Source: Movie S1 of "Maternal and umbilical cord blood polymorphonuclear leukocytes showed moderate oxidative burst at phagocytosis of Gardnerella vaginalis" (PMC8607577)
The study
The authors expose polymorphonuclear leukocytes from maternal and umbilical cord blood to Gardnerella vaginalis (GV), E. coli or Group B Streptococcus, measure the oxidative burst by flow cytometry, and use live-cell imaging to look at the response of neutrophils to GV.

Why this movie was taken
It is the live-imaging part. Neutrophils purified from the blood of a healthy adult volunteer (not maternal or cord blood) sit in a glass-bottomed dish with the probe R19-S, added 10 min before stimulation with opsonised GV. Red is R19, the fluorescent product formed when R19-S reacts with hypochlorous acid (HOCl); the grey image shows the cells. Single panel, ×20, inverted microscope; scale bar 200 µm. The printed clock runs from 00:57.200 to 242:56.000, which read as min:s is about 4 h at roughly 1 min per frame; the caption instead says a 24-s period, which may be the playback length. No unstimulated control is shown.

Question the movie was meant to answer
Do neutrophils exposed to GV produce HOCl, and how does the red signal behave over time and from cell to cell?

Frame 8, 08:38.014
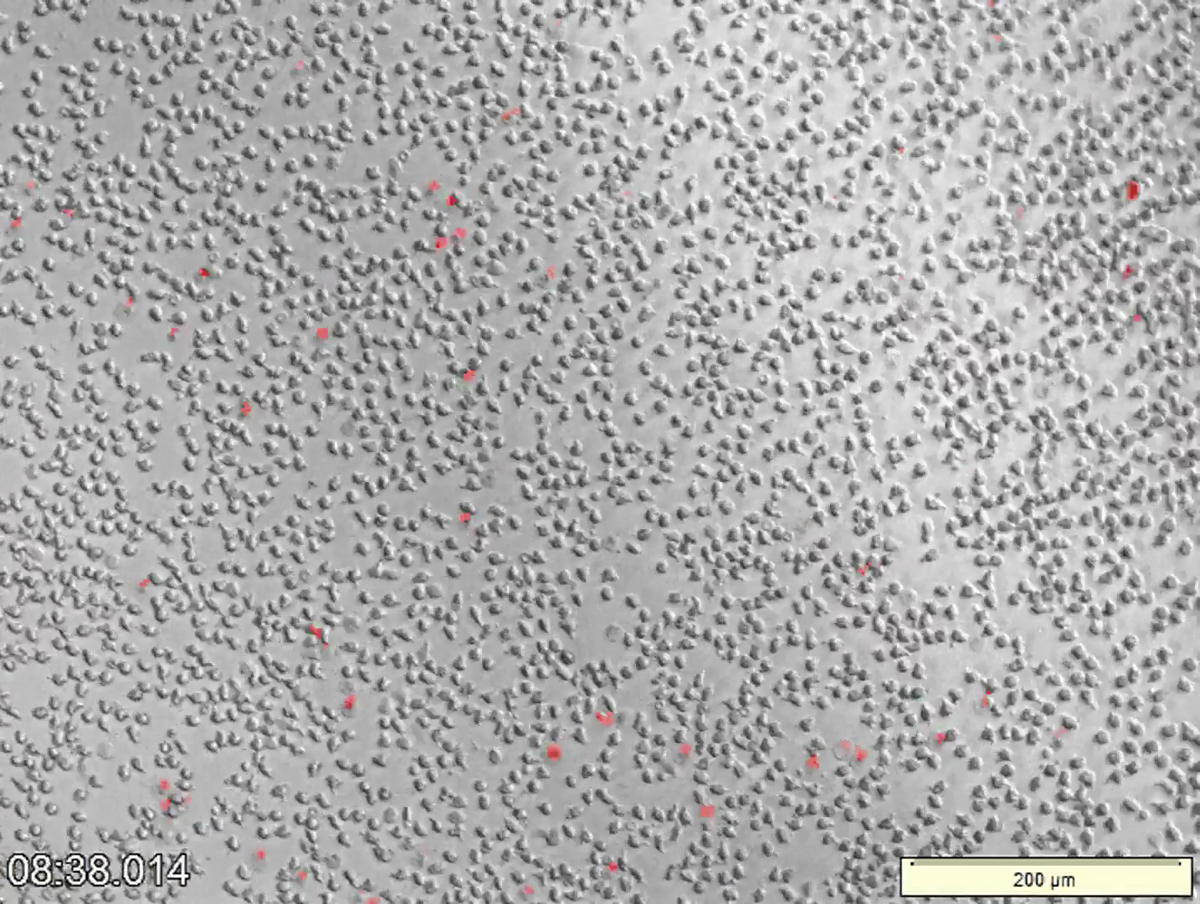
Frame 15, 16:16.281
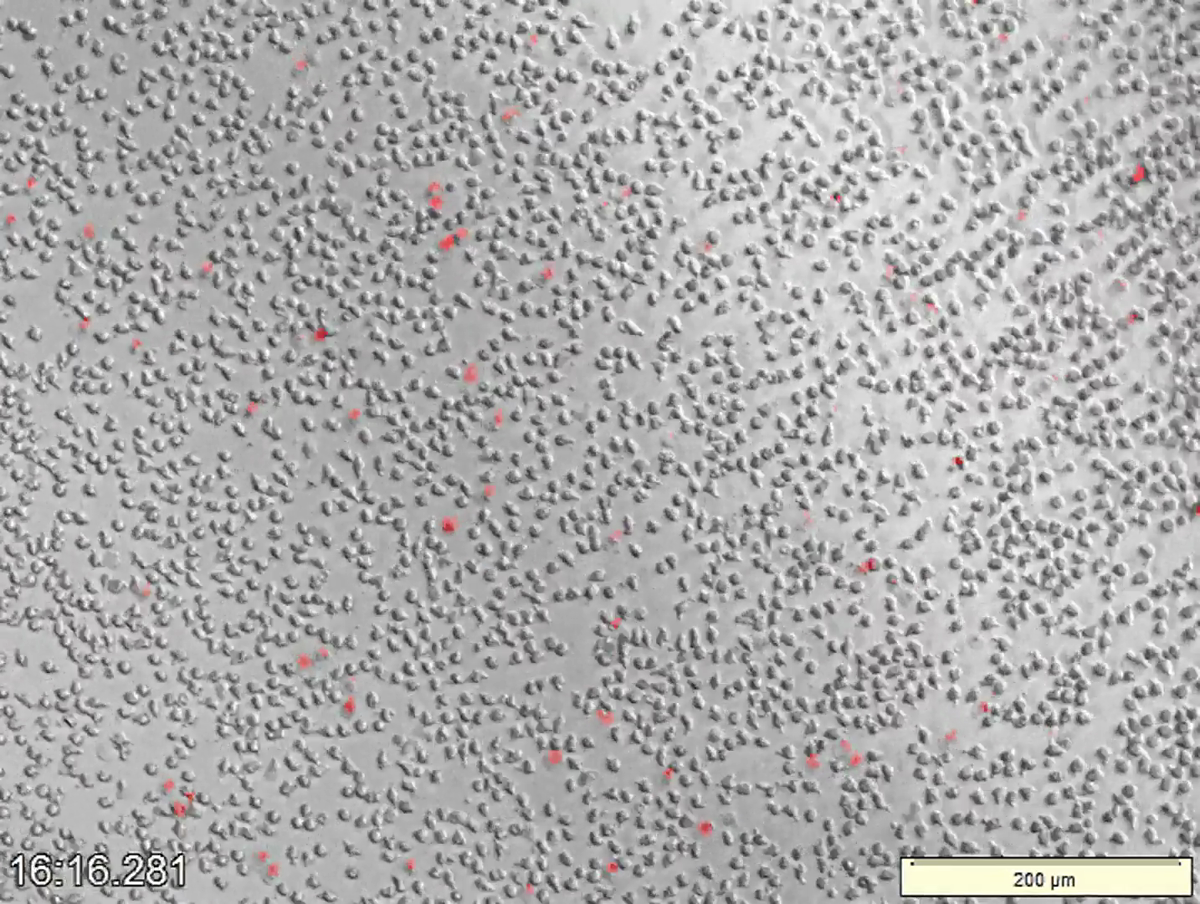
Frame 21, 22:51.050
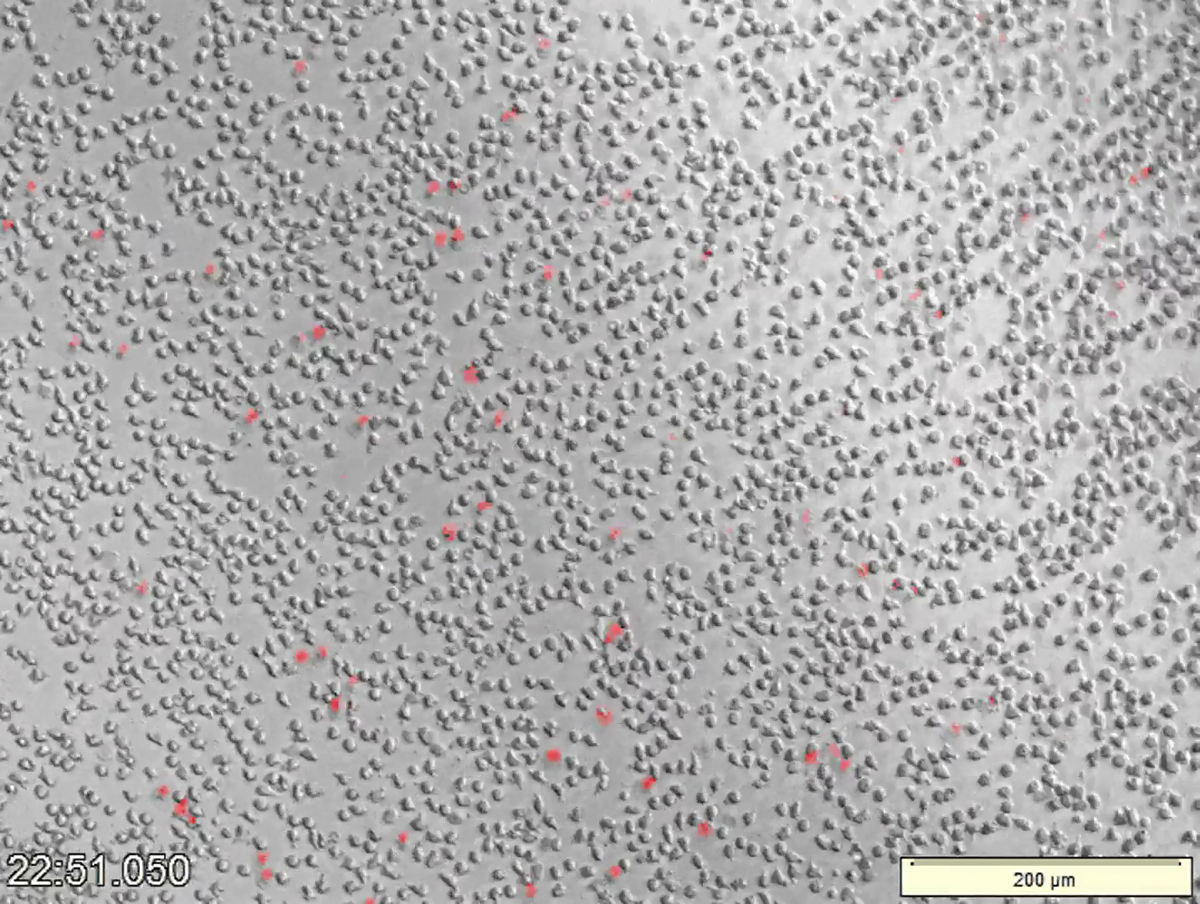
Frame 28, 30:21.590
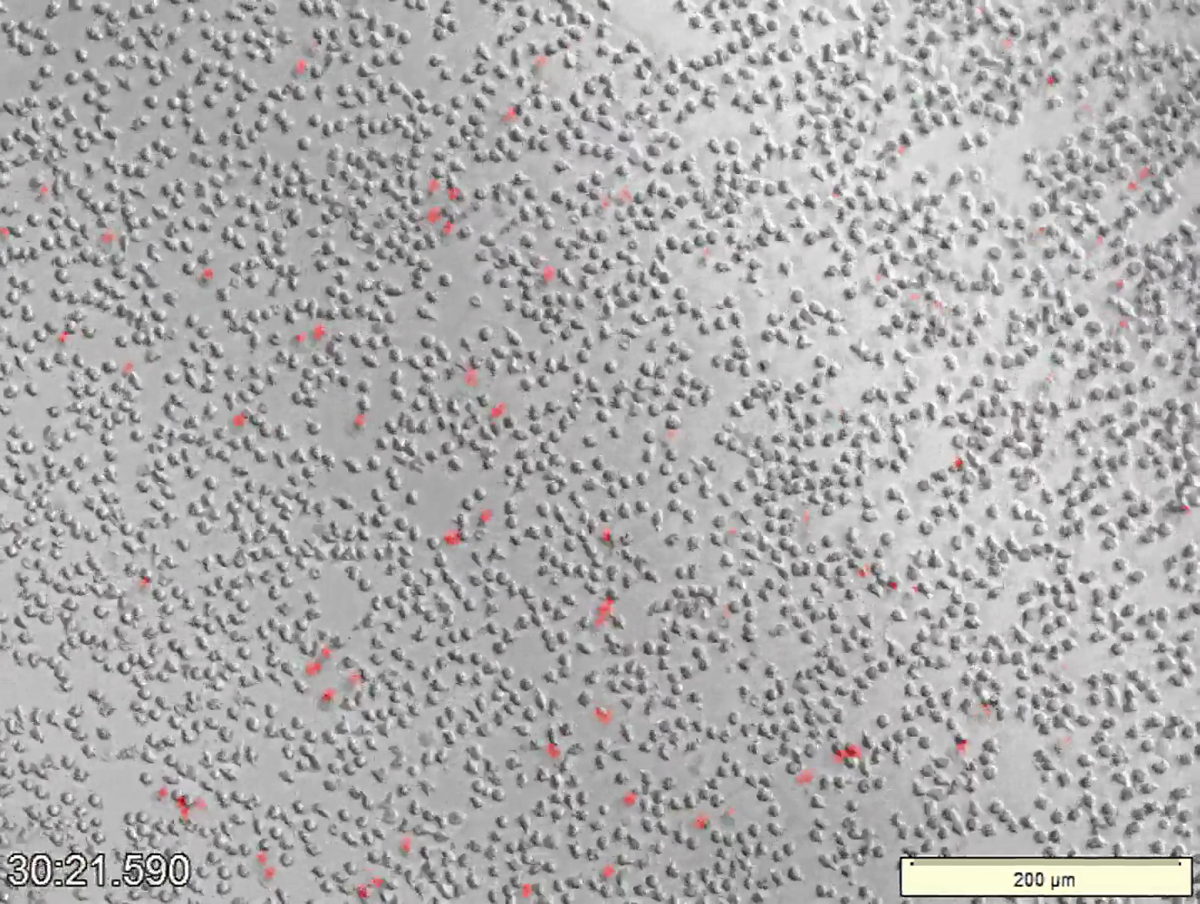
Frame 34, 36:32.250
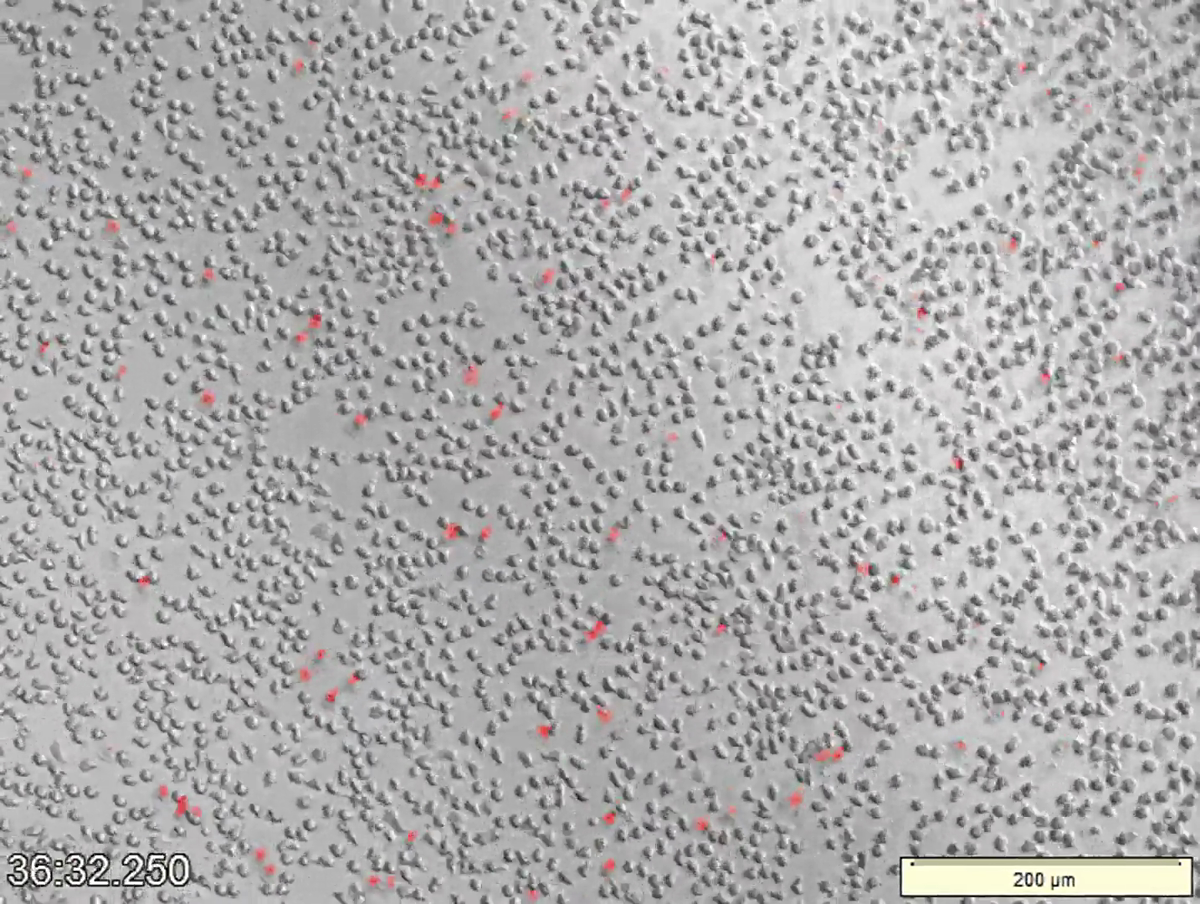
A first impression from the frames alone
Cells flatten and turn pale minutes before R19 appears, so R19 follows the shape change. Seen in the frames: in several separate cells a compact body becomes a pale, flat, immobile disc and stays negative. It then gains R19 about 3 to 27 minutes later and brightens in place, while fast crawlers stay negative. A phagocytic burst would be expected early, in a living cell handling bacteria. Inference, source: a dying or terminally spread neutrophil keeps active myeloperoxidase and makes HOCl late. Inference, sink: these cells become leaky and collect R19 that other cells made. Rhodamine-type dyes can partition into permeabilised cells, so a positive cell need not be the producer. The movie does not identify death, cell type or bacteria, and a spread monocyte is possible.

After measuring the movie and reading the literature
Some neutrophils flatten before turning red
In one movie, white blood cells that had stopped and spread into pale flat discs later lit up with a bleach-acid dye more often (9 of 21) than equally still round cells (2 of 45), but the movie cannot show whether they make the acid or only collect the dye.

First, what cannot be decided. There is one movie, with no unstimulated dish, inhibitor, death dye, bacterial label or cell marker. Whether flattened cells make hypochlorous acid, or merely gather its dye product, is untested.

What is seen is an order of events in some cells. Neutrophils given opsonised Gardnerella vaginalis were filmed for four hours with R19-S. The red layer is shifted 6-7 um from the grey layer throughout, so red often seems to sit on a neighbour. All measurements correct for this.

Looking forward, I marked static cells as flat and pale or round and compact, counting only red that began after the labelling window. By frame 60, 9 of 21 flat cells had reddened against 2 of 45 round ones (p=0.0003). The round cells are equally still, so stillness is not enough; a generic stillness detector found no enrichment. An objective contrast measure on the same cells agrees: 10 of 33 low-contrast cells reddened, 1 of 33 high-contrast. An earlier, larger count (15 of 27) was withdrawn because some onsets fell within the labelling window.

Looking backward from 31 stationary onsets, key-hidden scoring found a flat disc beforehand in 14, against 1 of 31 control spots. I had seen many of these cells before, and the controls were often bare glass. In 13 to 17 onsets no convincing disc was seen. The delay ranges from minutes to more than half an hour in two cells flat from the start.

Several results narrow the claim. Nine of 21 flat cells were not red by frame 120, and three large discs stayed negative. Eleven of 42 early red tracks moved appreciably, so crawling cells are not always negative. An automatic stillness lead was found in 21 of 31 events, but 31% of random spots also pass.

Mechanism is inference. Red starts as a spot about 2 um in half-width and spreads; new positives are not nearer old ones. This leans towards local production, but the display hides faint red, sharpening spots and lengthening delays, and a well-mixed dye would also show no proximity effect.

The paper describes only a heterogeneous rise and later quenching; neither figure shows flattening before red. The nearest paper opened describes flattening as the first step towards NET release, in fixed cells without an HOCl probe. What remains new is the live, per-cell order in a subset of cells: modest interest, mechanism open.

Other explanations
1. Sink: leaky dying cells collect R19 made elsewhere, about 25%. For: flattening, arrest, persistent late red. Against: focal onset, no proximity effect; but a well-mixed dye would give no proximity effect, so it is not excluded.
2. Detection threshold: HOCl starts at or before flattening and crosses the clipped display later, about 20%. For: zero pre-onset red, as clipping would give. Against: delays over 30 min in at least two cells (112,560; 105,752).
3. Flat cells are contaminating monocytes, about 10%. For: size; some large discs. Against: 615,633 and 494,170 were compact earlier.
4. Artefact of stillness or misregistration: unlikely as the whole account. Equally still round cells are the control (2/45) and the shift was corrected. It still accounts for part of the backward lead, since 31% of random spots pass the 6-frame rule.

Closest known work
Nearest opened: PMC10418979. Human neutrophils given PMA or A23187 flatten to about 15 um as the first stage before nuclear swelling and NET release. Same: flattening and size. Differs: fixed cells, no HOCl probe, no per-cell order. Left as new: in single cells followed live, flattening before visible R19 in a subset.
PMC3549523 (opened in part; review): oxidase activity lasts about 30 min after phagocytosis and is over well before NET release; MPO on NETs could make HOCl given H2O2. No R19 timing in the passages read.
PMC4153692 (opened in part): R19-S in mouse neutrophils by flow cytometry; no shape over time in the passages read.
PMC8416994 (opened in part): chlorolipids from neutrophils with E. coli; no single-cell timing in the passages read.
PMC5423591 (opening of abstract only): live imaging of NETosis inducers.
That spreading precedes the burst of adherent neutrophils is recalled, not retrieved: a lead only. The S. aureus study from the same laboratory (the paper's ref. 14) was not retrieved.

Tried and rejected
Generic detector of still textured spots: 74/599 later red v 483/3793 random, no enrichment; this counts against stillness alone as a predictor. Lowest-motion detector mostly found empty glass. Proximity of new to old positives: not significant. First forward count of 15/27 v 3/46 withdrawn because six onsets fell inside the label window. The stillness-lead rule is weak: 31% of random spots pass; 12 frames before onset only 17% of cells are in the stillest 10%. Blinding limits: one scorer who had seen many of these cells before; blind controls were still spots, many of them empty glass, so 14/31 v 1/31 shows discs are present but is not a cell-matched comparison. The 21 v 45 forward labels were by eye, from green images that red slightly darkens. Some onsets assigned to flat cells may belong to neighbours (555,837; 425,865).

